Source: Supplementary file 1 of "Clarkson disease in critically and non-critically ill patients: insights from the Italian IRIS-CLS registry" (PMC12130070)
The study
The authors review nearly three decades of Italian patients with idiopathic systemic capillary leak syndrome (ISCLS, Clarkson disease), a rare disorder with sudden attacks of raised capillary permeability and shock. They describe clinical course, laboratory findings, treatments and outcome.

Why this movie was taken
In one attack the small vessels under the tongue were filmed in vivo with a handheld video microscope (CytoCam), in a mechanically ventilated intensive-care patient who had received aggressive fluid resuscitation. The clip sets this patient beside a healthy control. Two labelled panels: left, "Healthy control"; right, "ISCLS attack". The image is greyscale. No dye or label is mentioned; with this type of microscope, vessels look dark because haemoglobin in red blood cells absorbs the light, and the paper says white dots inside capillaries are leukocytes. The two panels are different people and different fields, so vessel layout is not matched. Frame interval, playback speed and scale are not stated, and no clock or scale bar is visible in the frames supplied.

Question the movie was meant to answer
How do the blood content of, and flow through, capillaries and small vessels compare between a patient during an ISCLS attack and a healthy person?

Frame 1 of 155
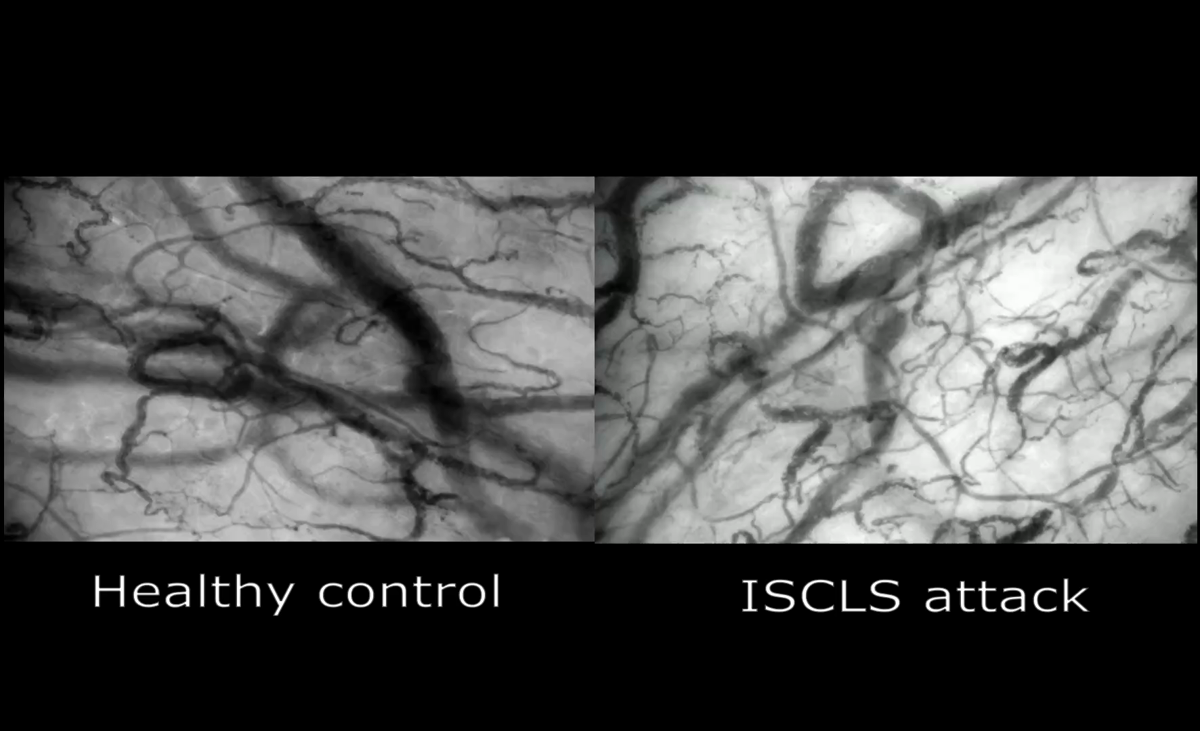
The sublingual microcirculation delivers oxygen to the mucosa: arterioles feed capillaries barely wider than a red cell, and venules collect the blood. Haemoglobin supplies the contrast, so we see columns of red cells rather than vessel walls, and a capillary holding only plasma would vanish. Normally the endothelium and its glycocalyx hold back most plasma protein, keeping fluid in the vessels. In ISCLS attacks this barrier is known to fail; plasma escapes, the remaining blood concentrates and becomes more viscous, and blood volume falls. This patient has also received large fluid volumes, which can dilute the blood and worsen oedema. The comparison asks how well small vessels are still filled and perfused.

In the healthy person, red cells fill a broad, dark vessel, probably a venule, and largely unbroken thin capillaries and loops cross the tissue around it. During the attack, the larger vessels still hold blood, so the bed has not emptied. Many of the patient's fine vessels, however, look beaded or end abruptly, and several wider ones hold coarse, granular columns. That suggests uneven red-cell filling, perhaps with aggregation or slow flow, although vessels leaving the focal plane can also seem to end. The paler tissue could reflect oedema or simply illumination. A single frame cannot show flow in either person.

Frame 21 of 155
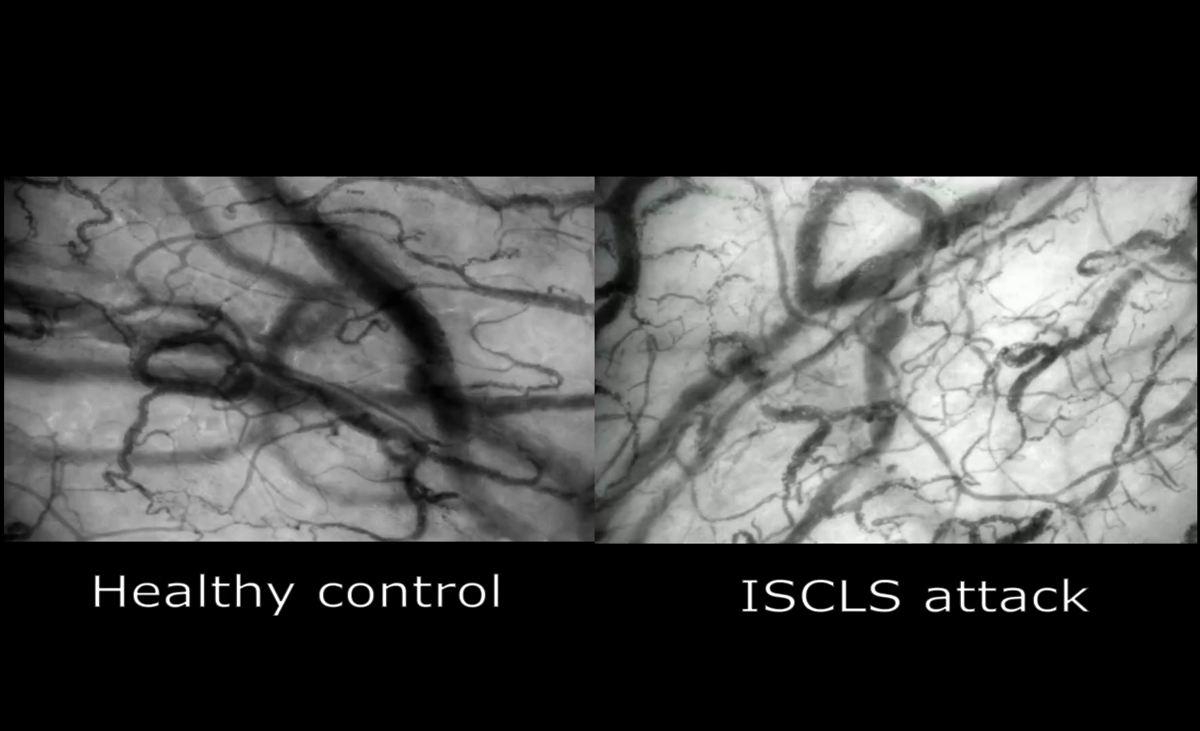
Blood is flowing through capillaries in both people, and pale bodies carried between the red cells make it visible. Each interrupts the dark column and is either a leukocyte, which lacks haemoglobin, or a plasma gap; both look pale in this kind of imaging (PMC9493019).

In the healthy person, one appears near frame 11 in the thin bent capillary beside the broad venule-like vessel and runs around its bend by about frame 19. It covers roughly two capillary widths per frame, and the column closes behind it at once. In the patient, a similar body takes many frames to round a smooth U-shaped capillary, at about two-thirds of a width per frame. Another travels along the thin capillary that leads to a dark, granular limb.

These capillaries are about equally wide in both panels, so the patient's flow looks slower as displayed, although equal playback speed is not documented. The patient's beaded chain of fine vessel segments hardly changes, which fits very slow or stopped red cells, but a kinked vessel dipping out of focus could look the same. No larger vessel opens, empties or clearly changes calibre.

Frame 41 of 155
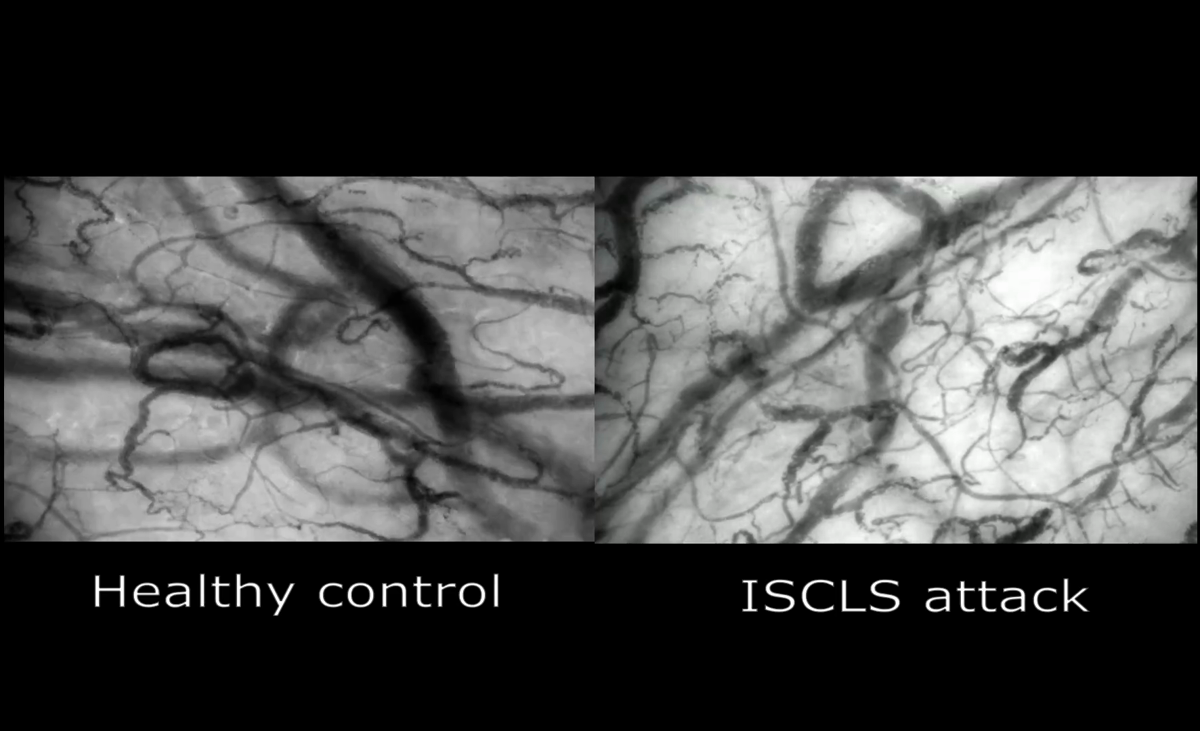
A pale body in the patient slows sharply as it leaves a capillary, as blood should when it enters a wider vessel. It moves through the thin capillary until about frame 28, then creeps at roughly one-sixth of that speed where the capillary meets the dark, granular limb. The capillary therefore drains into the limb, which is probably a postcapillary venule. A larger cross-section alone lowers velocity; a leukocyte beginning to roll on the endothelium would slow too. Marked slowing at this junction has been used to identify rolling leukocytes (PMC9493019), but one faint body cannot separate these causes.

Elsewhere in the patient, another gap rounds the U-shaped capillary. One interrupted fine vessel gradually darkens where its column was broken, so a few red cells are probably collecting in it; small focus changes could contribute. The beaded chain keeps its pattern.

In the healthy person, a long pale stretch enters the fine, wavy capillary beside the dark lower trunk near frame 34 and passes toward that trunk within about eight frames. The capillary loses part of its red-cell column only briefly, showing how uneven filling can be normal and short-lived when flow is brisk.

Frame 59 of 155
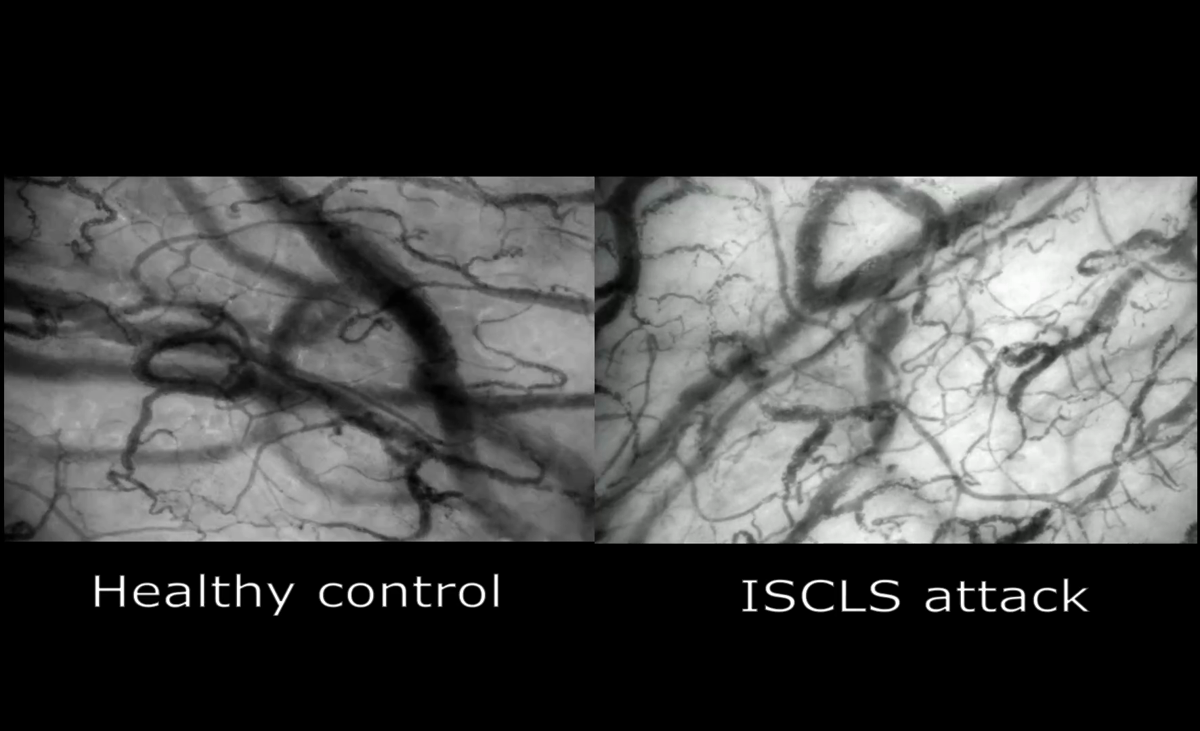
Red cells keep reaching the patient's capillaries, but the branches carry them at very different speeds. A pale gap crosses a short wavy capillary by about frame 53 at nearly one capillary width per frame, and others follow a longer capillary at a similar pace. Meanwhile a pale body in a broader vessel below the ring-like one advances only about a tenth of that vessel's width per frame, and the beaded chain barely changes. Neighbouring patches of mucosa are therefore probably supplied unevenly even though larger vessels stay full.

In the healthy person, another gap enters the thin bent capillary near frame 55 and again moves at about two capillary widths per frame, along the same route and in the same direction as before. Not everything there is fast: a pale body in a wider vessel near the lower edge of the network creeps along more slowly than the texture around it earlier in that vessel. It could be a leukocyte rolling along the wall, which also occurs in people without infection (PMC6164176).

No large vessel opens or empties. Without a time scale, this stability says nothing about arteriolar control.

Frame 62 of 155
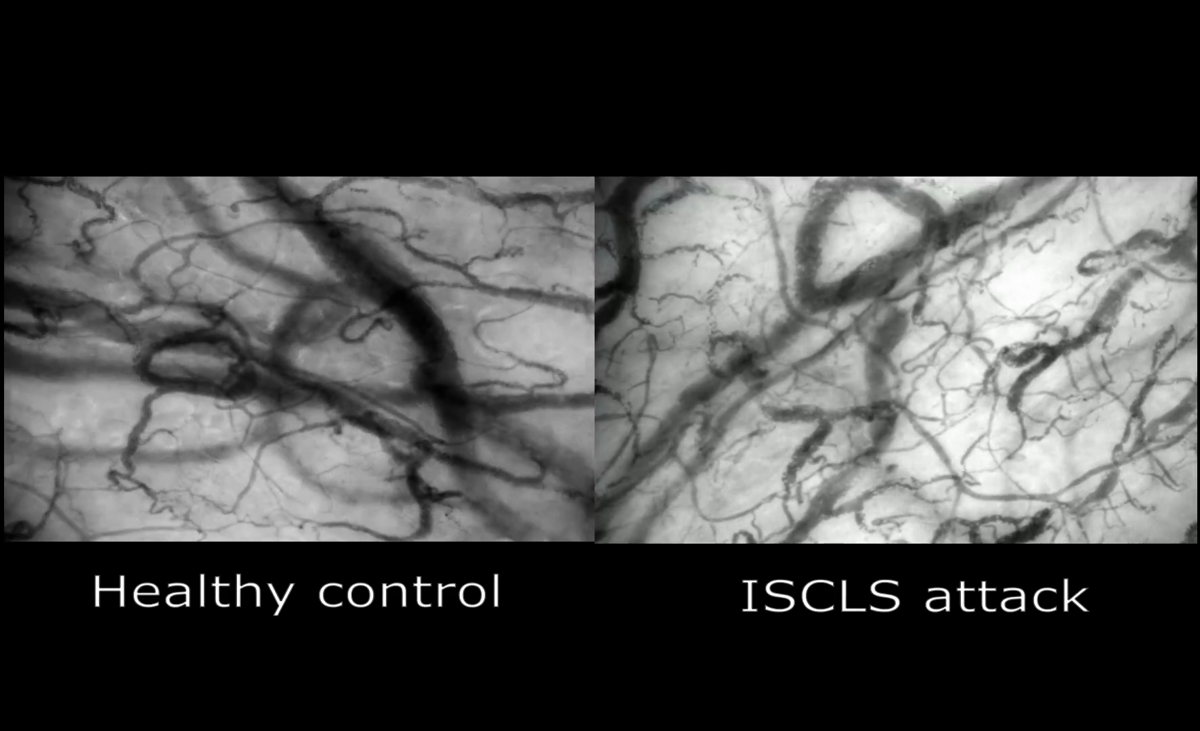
Red cells advance by clearly different distances in the two people over these three frames. In the healthy person, a pale gap moves along the thin bent capillary by about two capillary widths per frame, and a second sweeps into the wavy capillary near the dark lower trunk even faster. In the patient, a gap in the long capillary moves about one width per frame, while the body in the broader vessel below the ring-like one hardly advances.

The healthy person's finest capillaries, in the delicate mesh beyond the tortuous branch, also look faint, grainy and interrupted in places. My contrast in the first frame was therefore too sharp: some beading is normal, because red cells pass through the narrowest capillaries in single file with plasma between them.

What sets the patient apart is how slowly the gaps travel, and how long interrupted segments last without being refilled. Thicker, concentrated blood, low driving pressure, aggregated cells or swollen tissue could each slow it, and the movie cannot choose between them. The panels may also not share the same playback rate.

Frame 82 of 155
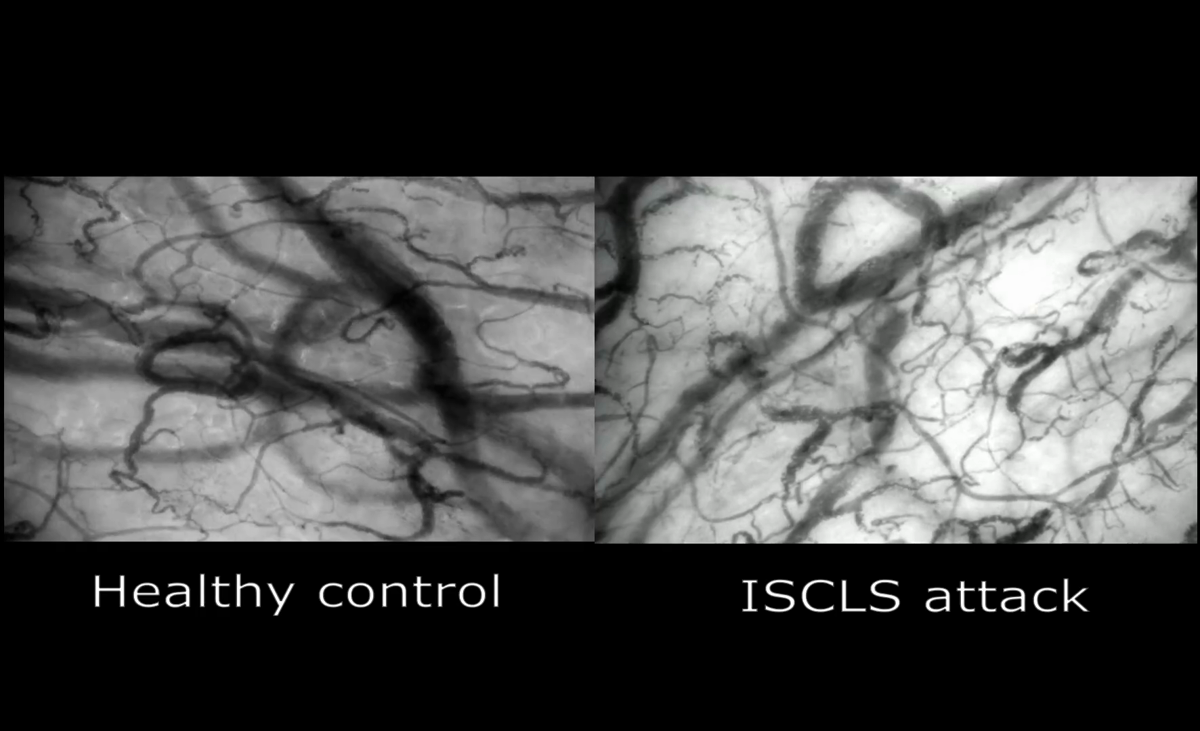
The patient's capillaries drain into a slow postcapillary venule. The thin capillary along which a pale body travelled earlier widens abruptly into the dark, granular limb, which joins a looped limb and continues as a broader, paler trunk. Small pale specks and grain in that trunk creep away from the limbs by far less than a vessel width per frame. That gives the direction: capillary, limb, trunk. Some specks could be leukocytes and others plasma gaps; none can be called adherent, because this trunk's grain is still moving.

A second coarse limb now receives a pale gap through its own thin feeding vessel, so widening from capillary to granular limb is a repeated pattern. In other tissues, postcapillary venules are major sites of inflammatory leak and leukocyte adhesion. Brief dimming of the whole field is illumination.

In the healthy person, a pale gap crosses the faint mesh at about frame 70 and runs into the zigzag capillary, disappearing there by about frame 77. The mesh end is thus upstream, and blood reaches the tortuous branch through the zigzag. This passage takes only eight frames, so the faint mesh is perfused even though its columns look broken.

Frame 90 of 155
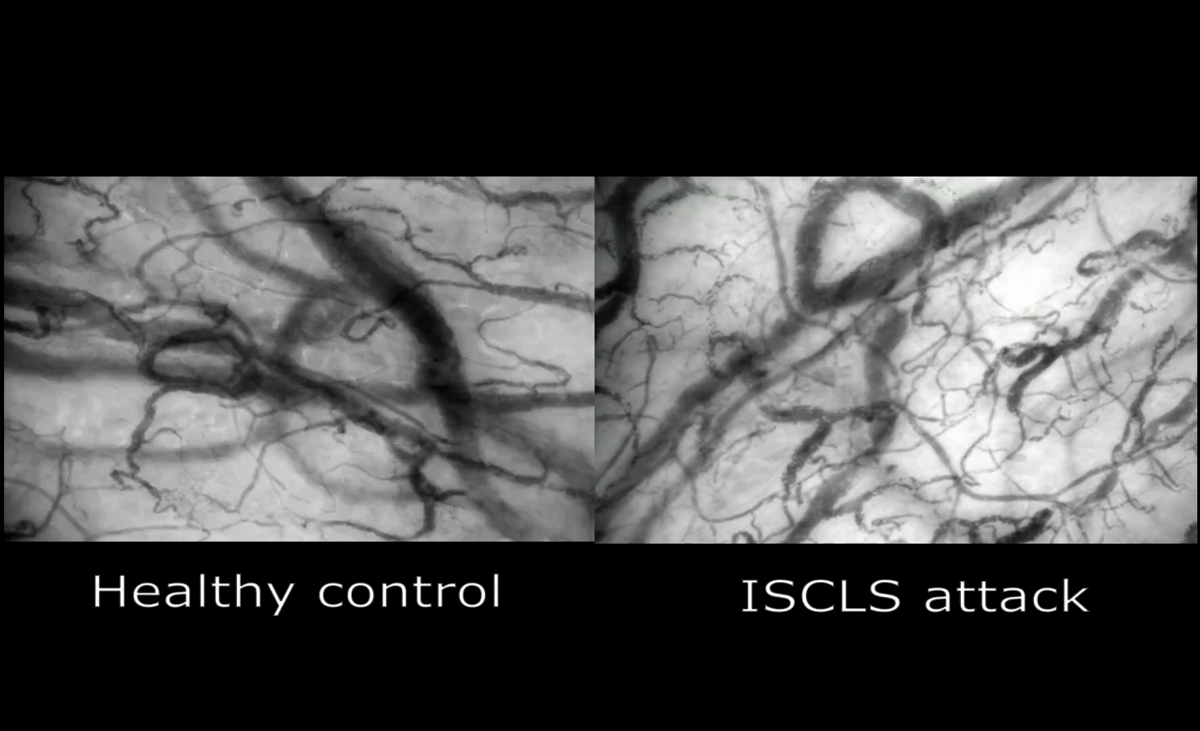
Flow continues in both people while illumination flickers. In the healthy person, the whole tissue brightens and dims together. The tortuous branch looks slightly narrower and paler in the brighter moments and regains its weight in the darker ones, so it is neither constricting nor losing red cells.

A pale gap moves quickly along a short vessel toward the broad venule-like one it overlies. The zigzag capillary stays filled and continues through the faint mesh to another fine vessel. The gap seen crossing that mesh earlier showed blood entering the zigzag from the mesh and passing toward the tortuous branch, so this path is a working exchange route.

In the patient, a new gap enters the smooth U-shaped capillary, and the gap feeding the second coarse limb creeps on by a small fraction of a capillary width per frame. Brisk and sluggish paths thus coexist within one small area of mucosa, beside well-filled larger vessels. Sluggish, uneven flow fits this better than a collapsed bed, since collapse would leave no moving gaps. The beaded chain still keeps its pattern.

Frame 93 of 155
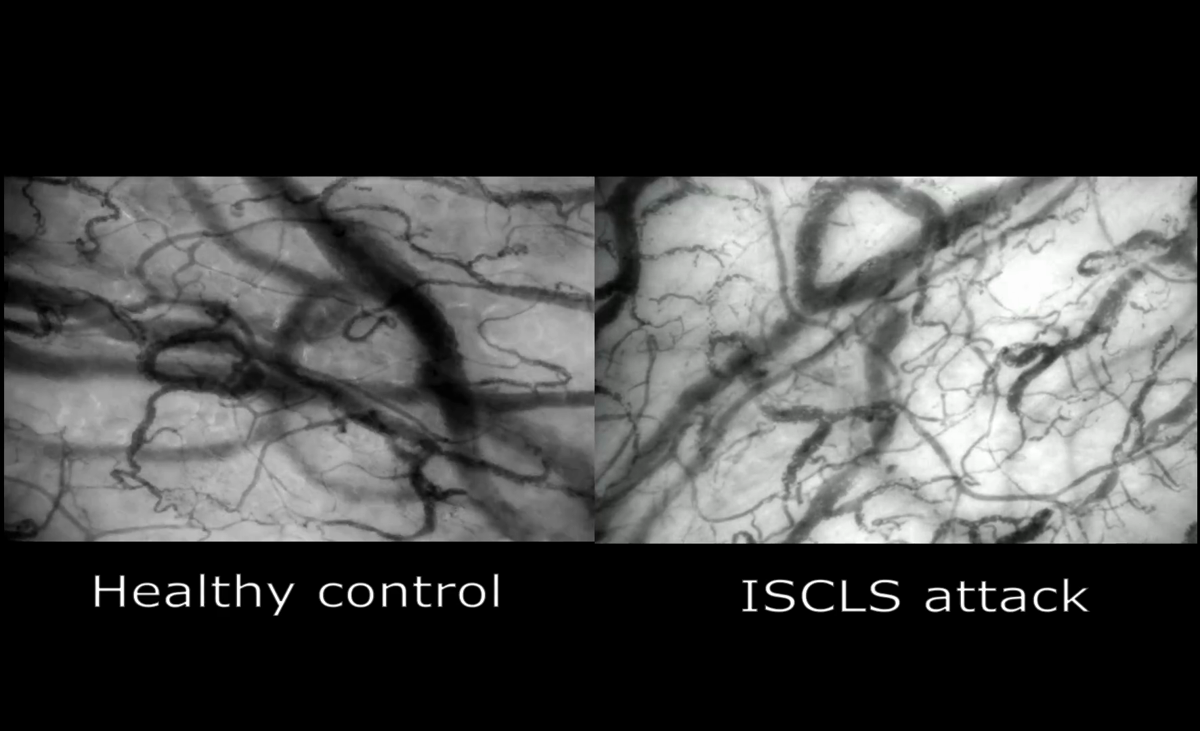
Red cells continue to pass through both beds, and no large vessel opens, empties or changes calibre. In the healthy person, the looped vessel and its tortuous branch abruptly look darker and grainier while keeping their course and width. The surrounding tissue darkens and sharpens at the same moment, so this is a change in image rendering rather than arriving blood or new aggregation.

The pale gap in the short vessel overlying the broad venule-like one reaches its end during the same frames, so movement continues through the change in brightness.

The sharper view may resolve individual red cells or small groups along the column edges, which means normal blood can look granular in these wider vessels too. Texture alone is therefore weak evidence for slow or aggregated cells. The patient's movement is better evidence: the gap in the U-shaped capillary advances only about two-thirds of a capillary width per frame, and the one feeding the second coarse limb hardly moves. Slower columns could come from aggregation, viscosity or low driving pressure.

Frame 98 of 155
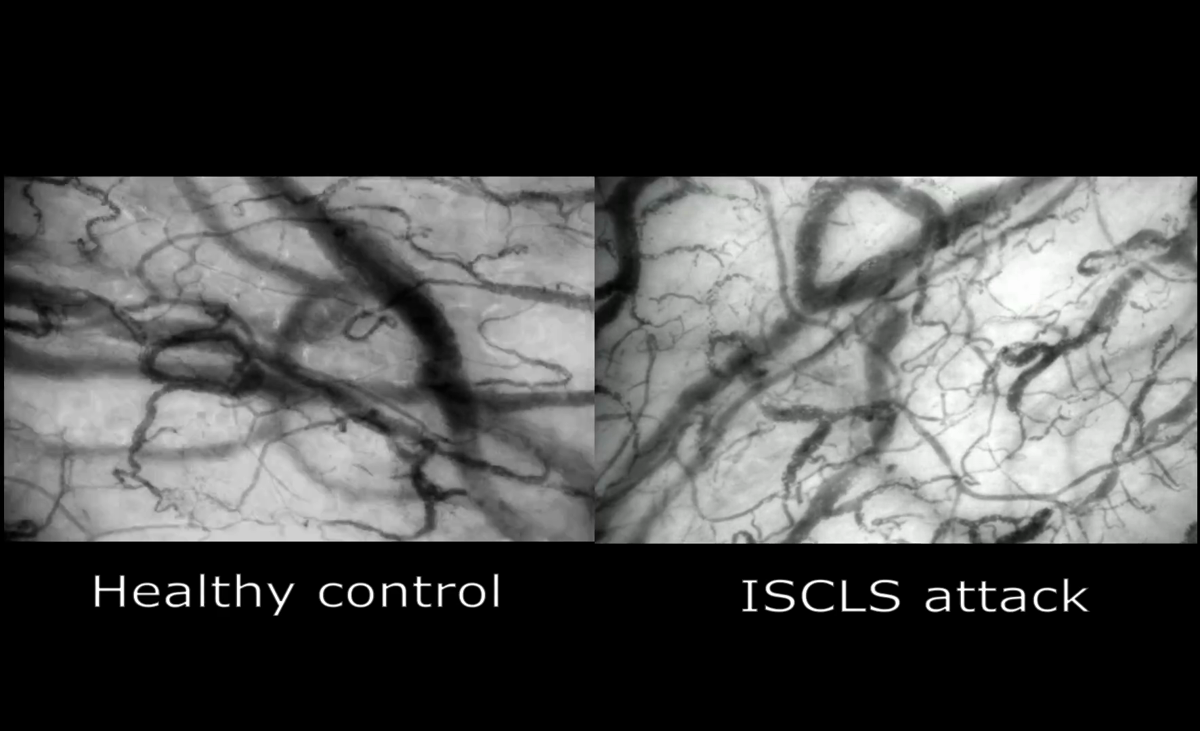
One healthy capillary briefly loses part of its red-cell column. From about frame 95, a long pale stretch enters the fine wavy capillary near the dark lower trunk, and by frame 98 only an isolated length of red cells remains between pale ends. A run of plasma, or a leukocyte with plasma around it, would do this; because the gap travels toward the trunk, the capillary is probably not being squeezed shut.

The healthy mucosa also lightens step by step, and vessels lighten with it. Pressing the probe harder could pale the tissue, but it would probably squeeze low-pressure venules first. The broad venule-like vessel keeps its width, so illumination fits better.

The tortuous branch crosses over a broad, blurred vessel, showing that superficial exchange vessels overlie deeper ones, probably collecting venules. The patient's bed is layered too, so some interrupted capillaries may simply dip out of focus. Meanwhile a pale gap follows the patient's smooth U-shaped capillary at about two-thirds of a width per frame. That capillary is being perfused slowly, whereas interrupted neighbours show no comparable passage.

